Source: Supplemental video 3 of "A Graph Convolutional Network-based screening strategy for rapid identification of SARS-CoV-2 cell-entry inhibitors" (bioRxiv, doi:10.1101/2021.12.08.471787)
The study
The authors use a machine-learning model to pick candidate small molecules from large libraries, then test them in cultured human cells for effects on uptake of fluorescent alpha-synuclein fibrils, entry of SARS-CoV-2 pseudotyped particles, cell viability and the actin cytoskeleton.

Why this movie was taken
It belongs to a set of three live-imaging videos of cells expressing GFP-tagged Tractin (green), a reporter that binds actin filaments. The set compares untreated cells with cells given one candidate compound, NCGC00115755-02. The file has no descriptive caption, so it is unsure whether this movie is an untreated or a treated cell, and at what dose or time after addition. The cell line is not stated for the videos; U2OS is likely, as it was used for the related fixed-cell actin staining. Single green channel, one panel, 20 frames, 396 by 396 pixels. Frame interval and scale are not given.

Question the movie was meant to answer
How are actin structures arranged in the living cell, and how do they behave over time in this condition?

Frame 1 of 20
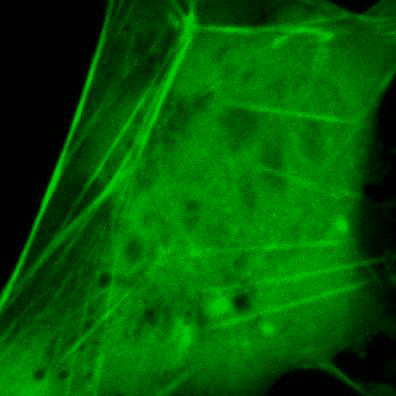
The cell is holding itself under tension with actin stress fibers, bundles that in adherent cells are normally cross-linked by alpha-actinin, pulled by myosin II and anchored to the substrate through focal adhesions. GFP-Tractin marks the filaments, while its unbound fraction fills the cytoplasm. Actin also builds the cortex and the membrane folds and coats used in endocytosis, so a compound that disturbs it could block uptake of fibrils or viral particles. The movie asks whether this network holds its form or remodels; whether this cell is treated is unknown.

At the start, the network is well assembled but uneven. A thick bundle follows one smooth free edge, and others converge on a bright node, probably a shared anchorage or a cell contact. The broad cell body carries only a few separate fibers, most running toward the opposite margin, over a strong diffuse signal that probably combines free reporter, fine cortical mesh and out-of-focus cytoplasm. Round dark spots exclude the reporter, as vacuoles, large endosomes or lipid droplets would. Several compact bright patches lie among them, possibly actin around membrane compartments or reporter-rich aggregates. No broad ruffled lamellipodium is evident. Sparse central fibers alone cannot show a drug effect, since untreated cells vary this way too.

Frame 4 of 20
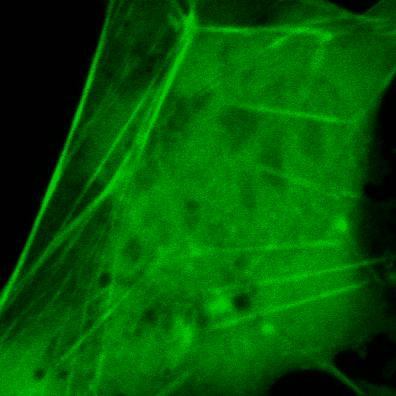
The cell is keeping its tension-bearing network in place: the edge bundle, the fibers converging on the node and the separate fibers across the body keep their courses and end points. Their anchorages are therefore holding, with no visible snapping or retraction. Actin subunits and cross-linkers could still be exchanging inside these bundles, since steady brightness does not reveal turnover.

The short hooked bundle near the upper contact is the best candidate for remodeling. Its free arm looks straighter and slightly longer, as tension or filament alignment could cause, although a small focus change could do the same. Fine mottling in the cell body shifts, probably through small movements of organelles and cortical mesh.

The compact reporter-rich patches persist, as does the large reporter-free compartment beside one of them. That gives no sign of actin coats assembling and dispersing here, but with the frame interval unknown, it cannot rule out brief endocytic actin bursts or separate stable coats from aggregates.

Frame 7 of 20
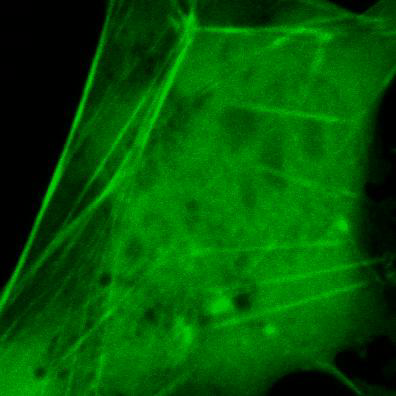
The cell keeps its load-bearing framework unchanged while one small bundle goes on compacting. The edge bundle, the node bundles and the long fibers to the opposite margin hold their signal along both inner and outer stretches, so there is no sign here of filament loss or of tension being released.

The hooked bundle's free arm is where actin is visibly reorganizing. It began as a broad band with an open middle, and is now about a third narrower and brighter, as expected if loosely spaced filaments are being drawn together by cross-linkers or myosin II. A thick, tilted bundle coming level with the focal plane would look similar, so this is probable rather than certain. The oblique fiber between the fiber-rich flank and the cell body shows a fainter inner tip in this frame, but that tip was still clear one frame earlier, so it counts only as flicker.

The compact patches persist. The small one below the lower fibers has moved by roughly a quarter of its own width, more than the larger patches or any stress fiber, so it is probably carried in the cytoplasm rather than tied to the bundle beside it.

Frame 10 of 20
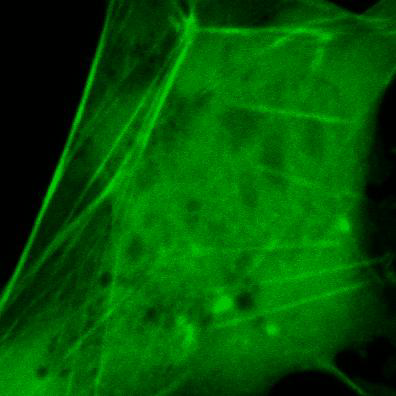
The cell is adding or aligning filament in a few thin bundles while the heavy edge and node bundles stay anchored at full strength. The fiber along the boundary between the cell body and the fiber-rich flank becomes more continuous, and a short oblique strand now stands out where it crosses the long fiber above the large reporter-free compartment. Both could be new bundling of filaments already in the cortex. The lower long fibers are at most slightly dimmer, too little to call disassembly, and the middle fiber's outer stretch is still traceable.

The hooked bundle's free arm stays narrow and brightens a little more, so its compaction is sustained rather than a passing fluctuation. A slow focus change remains a competing explanation wherever fibers sit at different heights.

The compact patches and the adjacent reporter-free compartment shift together toward the opposite margin, while the edge bundle hardly moves. They probably ride in slowly moving cytoplasm rather than being fixed to the stress fibers. Their persistence favors long-lived structures over brief endocytic coats.

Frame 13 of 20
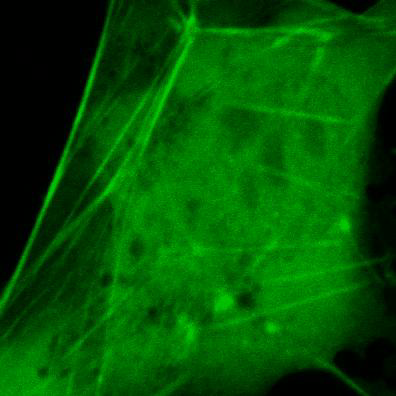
The cell is still holding its main tension network while its small bundles keep reorganizing in a consistent direction. The hooked bundle is the clearest local change: its free arm is brighter again and gains a faint tail pointing into the cell, toward the uppermost long fiber. Filaments may be joining the inner end of an already compacted bundle, though one optical section cannot exclude the bundle tilting into focus. The short oblique strand beside the large reporter-free compartment is also at its clearest so far, and fine strands fan out where the boundary fiber meets the node bundles.

The lower long fibers, in contrast, are now somewhat fainter than at the start, after allowing for the slow overall fading of the reporter, while the edge and node bundles are not. The middle fiber shows no recovery. Slow filament loss from thin bundles would do this, and so would their drifting slightly out of the focal plane.

The compact patches and the neighboring compartment have moved a little farther in the same general direction, and now also toward the node. Their movement is therefore a slow, continued shift rather than local jostling, probably with the surrounding cytoplasm.

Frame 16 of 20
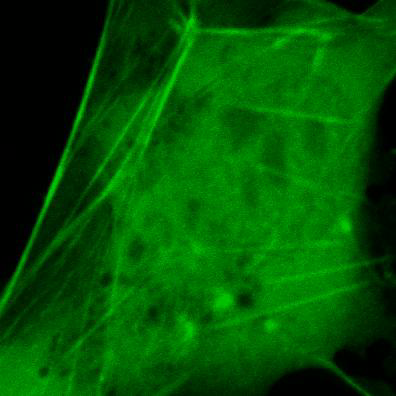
The cell keeps its contractile framework: the edge and node bundles and the outer ends of the long fibers hold their form, and the oblique fiber from the flank keeps its inner taper. The hooked bundle's free arm is still compact, and its faint inward tail is retained, so the added filament there has lasted beyond a single observation.

A new change begins at the concave lower margin. The thin fiber that leaves the cell there, probably a retraction fiber or a link to a neighbor, becomes brighter, and a faint strand starts to run from its base into the cell body. Actin may be aligning along a line of tension that joins the outside attachment to the internal network. Meanwhile the lower long fibers stay dimmer than at the start. Nothing recoils, so the cell is more likely shifting filament among thin bundles, or tilting slightly in focus, than breaking them.

A rounded reporter-free compartment comes into view beside the lower end of the boundary fiber. The compact patches persist, and the two beside the lower fibers and flank edge out a little farther toward the node, continuing their slow shift. This strengthens the case for long-lived reporter-rich structures, but does not show whether they are actin-coated compartments or aggregates.

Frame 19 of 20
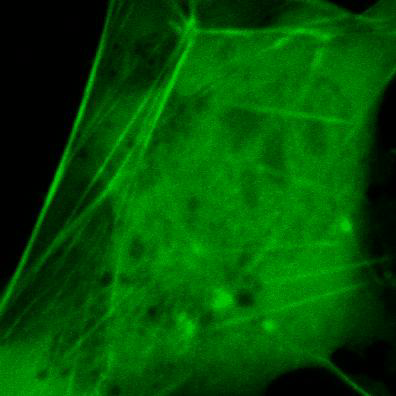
The cell keeps its load-bearing framework anchored, but the changes in its thin bundles now look progressive. At the concave lower margin, the fiber leaving the cell is brighter and straighter, and the strand behind it can be followed well into the cell body. This would fit a tensed attachment drawing filaments into line behind it, although a slow change in focus at this margin could contribute.

The boundary fiber changes in the opposite way at its lower end: its lowest stretch loses much of its signal and bends just as the rounded reporter-free compartment moves in beside it. The compartment may be displacing the bundle or lifting it out of the focal plane; nothing shows that it severs it. Higher up, the boundary fiber stays continuous, and the oblique fiber still meets it at a steady bend, where the two may be cross-linked. Its taper beyond the bend is faint but present.

The hooked bundle's free arm keeps its inward tail, while the middle and lower long fibers are dimmer than at the start. The compact patches persist; the small one below the lower fibers has moved partway back while the one nearest the flank continues toward the node, so they do not travel as one rigid set. The network does not collapse and no broad protrusion forms, but that stability cannot identify the cell as untreated.

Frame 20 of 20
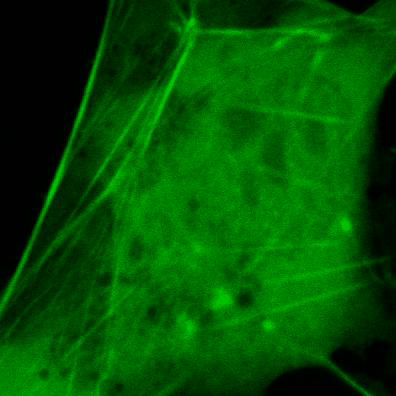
The cell ends the movie with its tension network intact: the edge bundle and node bundles are as strong relative to the rest of the cell as at the start, and the outer ends of the long fibers remain anchored. Little changes over this single frame. The oblique fiber keeps a faint strand beyond its bend on the boundary fiber, and the hooked bundle's free arm still carries its inward tail, which now reaches close to the uppermost long fiber. The internal strand behind the fiber at the concave lower margin is also at its clearest.

These features have built up over many frames, so they are not frame-to-frame flicker. They point to slow reorganization of thin bundles: some have compacted or lengthened while the middle and lower long fibers have faded. Gradual tilt or focus drift could still produce opposite changes at different heights, so real filament exchange is likely but not proven.

The compact patches persist, so they look long-lived, but their identity is unresolved. Overall, the cell maintains its heavy bundles while remodeling lightly around them, which could fit an untreated cell or a treated one whose stress fibers were spared or had already adjusted.

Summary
The cell holds its shape with actin stress fibers, which in adherent cells are typically pulled by myosin II and anchored at focal adhesions. GFP-Tractin marks the filaments, while its diffuse signal probably combines unbound reporter and fine cortical mesh. Overall signal falls by about 10%, as slow bleaching would cause, but relative to it the edge and node bundles keep their full contrast to frame 20, so the main anchorages appear to hold. Thin bundles change slowly and mostly in one direction. The hooked bundle's free arm narrows by about a third by frame 7, brightens to about frame 15, and carries an inward tail from about frame 13 that is clearest in frame 20. The boundary fiber becomes more continuous by frames 10–13, but its lowest stretch fades and bends in frames 17–20 as a reporter-free compartment moves in beside it. The lower long fibers lose roughly a fifth to two-fifths of their contrast, and the middle one also fades. From about frame 13, the fiber leaving the concave lower margin brightens and gains an internal strand. Compact patches persist and shift slowly. No collapse, recoil or broad protrusion appears. The frame interval is unknown, so no rates follow.

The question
The movie answers this partly. Frame 1 shows the arrangement: thick bundles along the free edge and converging on a node, with separate fibers across a diffuse, vacuole-dotted cell body. Later frames show the behavior: a stable main framework with slowly changing thin fibers. One thin optical section cannot exclude tilting or focus drift as the cause of those changes, and part of the small shift of the whole field may be stage drift, since the two companion videos also shift the same way. The movie cannot show what the compound does, because this cell's treatment, dose and timing are unknown. The companion videos show other cells whose bundles are arranged differently but also persist, so persistence alone does not mark a condition. Matched before-and-after recordings are needed.

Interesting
1. Thin fibers are remodeled while heavy bundles persist. The middle and lower long fibers fade as the boundary fiber and the hooked bundle's arm gain signal, and a short oblique strand among the long fibers stands out from about frames 8–10 onward. Load or filaments may be shifting between bundles. Confidence is moderate for the changes and low for the cause; z-stacks with myosin II and paxillin markers would separate remodeling from tilt, and laser cutting would test tension. F-tractin can itself bundle actin at high expression [PMC11809415], so an independent actin label is a needed control.

2. Compact patches last throughout, one beside a reporter-free compartment. They could be actin around membrane compartments, or reporter aggregates. Their persistence is well supported; their identity is not. Phalloidin, endolysosomal markers and photobleaching recovery could distinguish these, with soluble GFP as a control.

3. At the concave lower margin, the thin fiber leading out of the cell becomes brighter and straighter, while a strand behind it grows steadily clearer inside the body from about frame 13 to frame 20. It may be a tensed retraction fiber or cell link becoming continuous with internal actin. Confidence is moderate for the change and low for this explanation; a membrane marker, volume imaging and laser cutting would test it.

